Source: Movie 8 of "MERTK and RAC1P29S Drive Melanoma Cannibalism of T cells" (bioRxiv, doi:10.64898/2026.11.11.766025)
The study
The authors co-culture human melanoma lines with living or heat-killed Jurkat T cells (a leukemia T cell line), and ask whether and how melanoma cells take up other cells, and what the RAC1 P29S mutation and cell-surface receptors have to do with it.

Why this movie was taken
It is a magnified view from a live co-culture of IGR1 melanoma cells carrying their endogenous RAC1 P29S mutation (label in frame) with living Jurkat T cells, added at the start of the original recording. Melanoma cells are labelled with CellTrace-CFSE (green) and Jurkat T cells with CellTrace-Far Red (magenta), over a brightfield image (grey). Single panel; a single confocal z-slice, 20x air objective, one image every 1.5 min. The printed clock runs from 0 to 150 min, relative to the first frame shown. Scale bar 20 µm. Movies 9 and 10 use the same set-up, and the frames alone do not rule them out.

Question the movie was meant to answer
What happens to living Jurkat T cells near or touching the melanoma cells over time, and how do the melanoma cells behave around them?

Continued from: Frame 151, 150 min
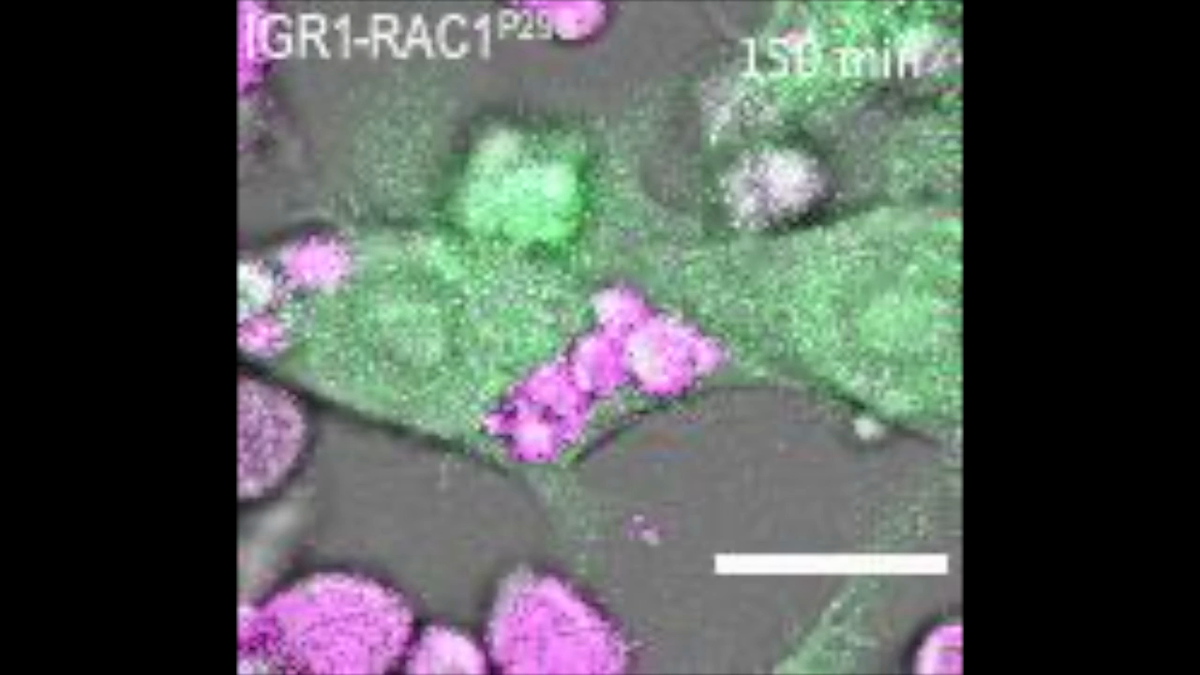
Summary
The central IGR1 melanoma cell combines mobile, probably actin-driven protrusions with adhesion that can hold and apparently engulf T cells. At 0 min two Far Red bodies already lay within its outline; the longer recording of this cell shows they came from one mass held for at least 2.5 h. It extended a CFSE-positive sheet to a T cell at 9–12 min, advanced a tense, pointed margin onto it by 18 min and raised paired flaps around it at 19 min. The T cell squeezed into the point at 21–25 min, separated from outside material by about 37 min, and lay deeper, surrounded by CFSE-positive cytoplasm, by 43 min. A second apparent uptake took in a lobed, dying-looking T cell that had rested at the lower corner since about 63 min and entered in pieces at 81–91 min. A further body appeared beside the bridge at 63–69 min, near where a lobed cluster had blurred out of focus at 49–54 min. The cell then gathered its newer cargo into a beaded chain. Many other T cells touched the margin, crawled along or across the cell, or pulled free, as one did at 147–148 min. RAC1 P29S could promote this probing, but its contribution was not tested here.

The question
The movie answers partly. Some T cells from a living culture are apparently engulfed by the melanoma cell, while most contacts stay reversible. The best evidence is the first capture (12–43 min), with a two-sided cup at 19 min, followed by the corner event (81–91 min). The corner cargo stays within the outline to 150 min; the first captured cell stays within it until the field edge cuts it off at the end. The melanoma cell behaves actively, extending sheets, flaps, ruffles and adhesive tails, then retracting and moving cargo inward. A single optical slice cannot prove closure, and cells lying over or under it mimicked uptake at 84–96 and 99–121 min. No viability marker shows whether targets were alive at entry: the first looked motile, the second probably dying. Fate is unresolved because Far Red losses repeatedly reversed. Without a wild-type comparison, this clip says nothing about whether P29S is required.

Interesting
1. Uptake may favour one pole. Both entries seen in the slice occurred at the same pointed lower end, while T cells touching the long margins stayed outside; the body by the bridge, if it came in from above or below, would be an exception. This could reflect locally concentrated receptors or active RAC1, or simply chance with two events. Confidence is low. Map entry sites across many cells with z-stacks, a RAC1 activity sensor and receptor labelling.

2. Two kinds of target may be taken in two ways. The motile-looking first target was wrapped by a cup within minutes, whereas the second, a smooth sphere with dense lobes, was tethered for about 20 min and entered piece by piece. Dying cells might be held longer, or the melanoma cell might itself injure what it holds; the second target already looked blebbed when it arrived. Confidence is low to moderate. Use live annexin V and caspase reporters, a T cell membrane marker and z-stacks.

3. Cargo persists for hours. One of the two oldest bodies stays strongly labelled to 150 min, making about 5 h of residence when the longer recording is included, and bodies touched and separated without merging, suggesting separate vacuoles that mature slowly. The covalent dye could also outlast digestion. Confidence is moderate for retention within the outline and low for vacuole identity. Test with a pH-sensitive T cell dye, LAMP1 imaging and electron microscopy, which would also check enclosure.

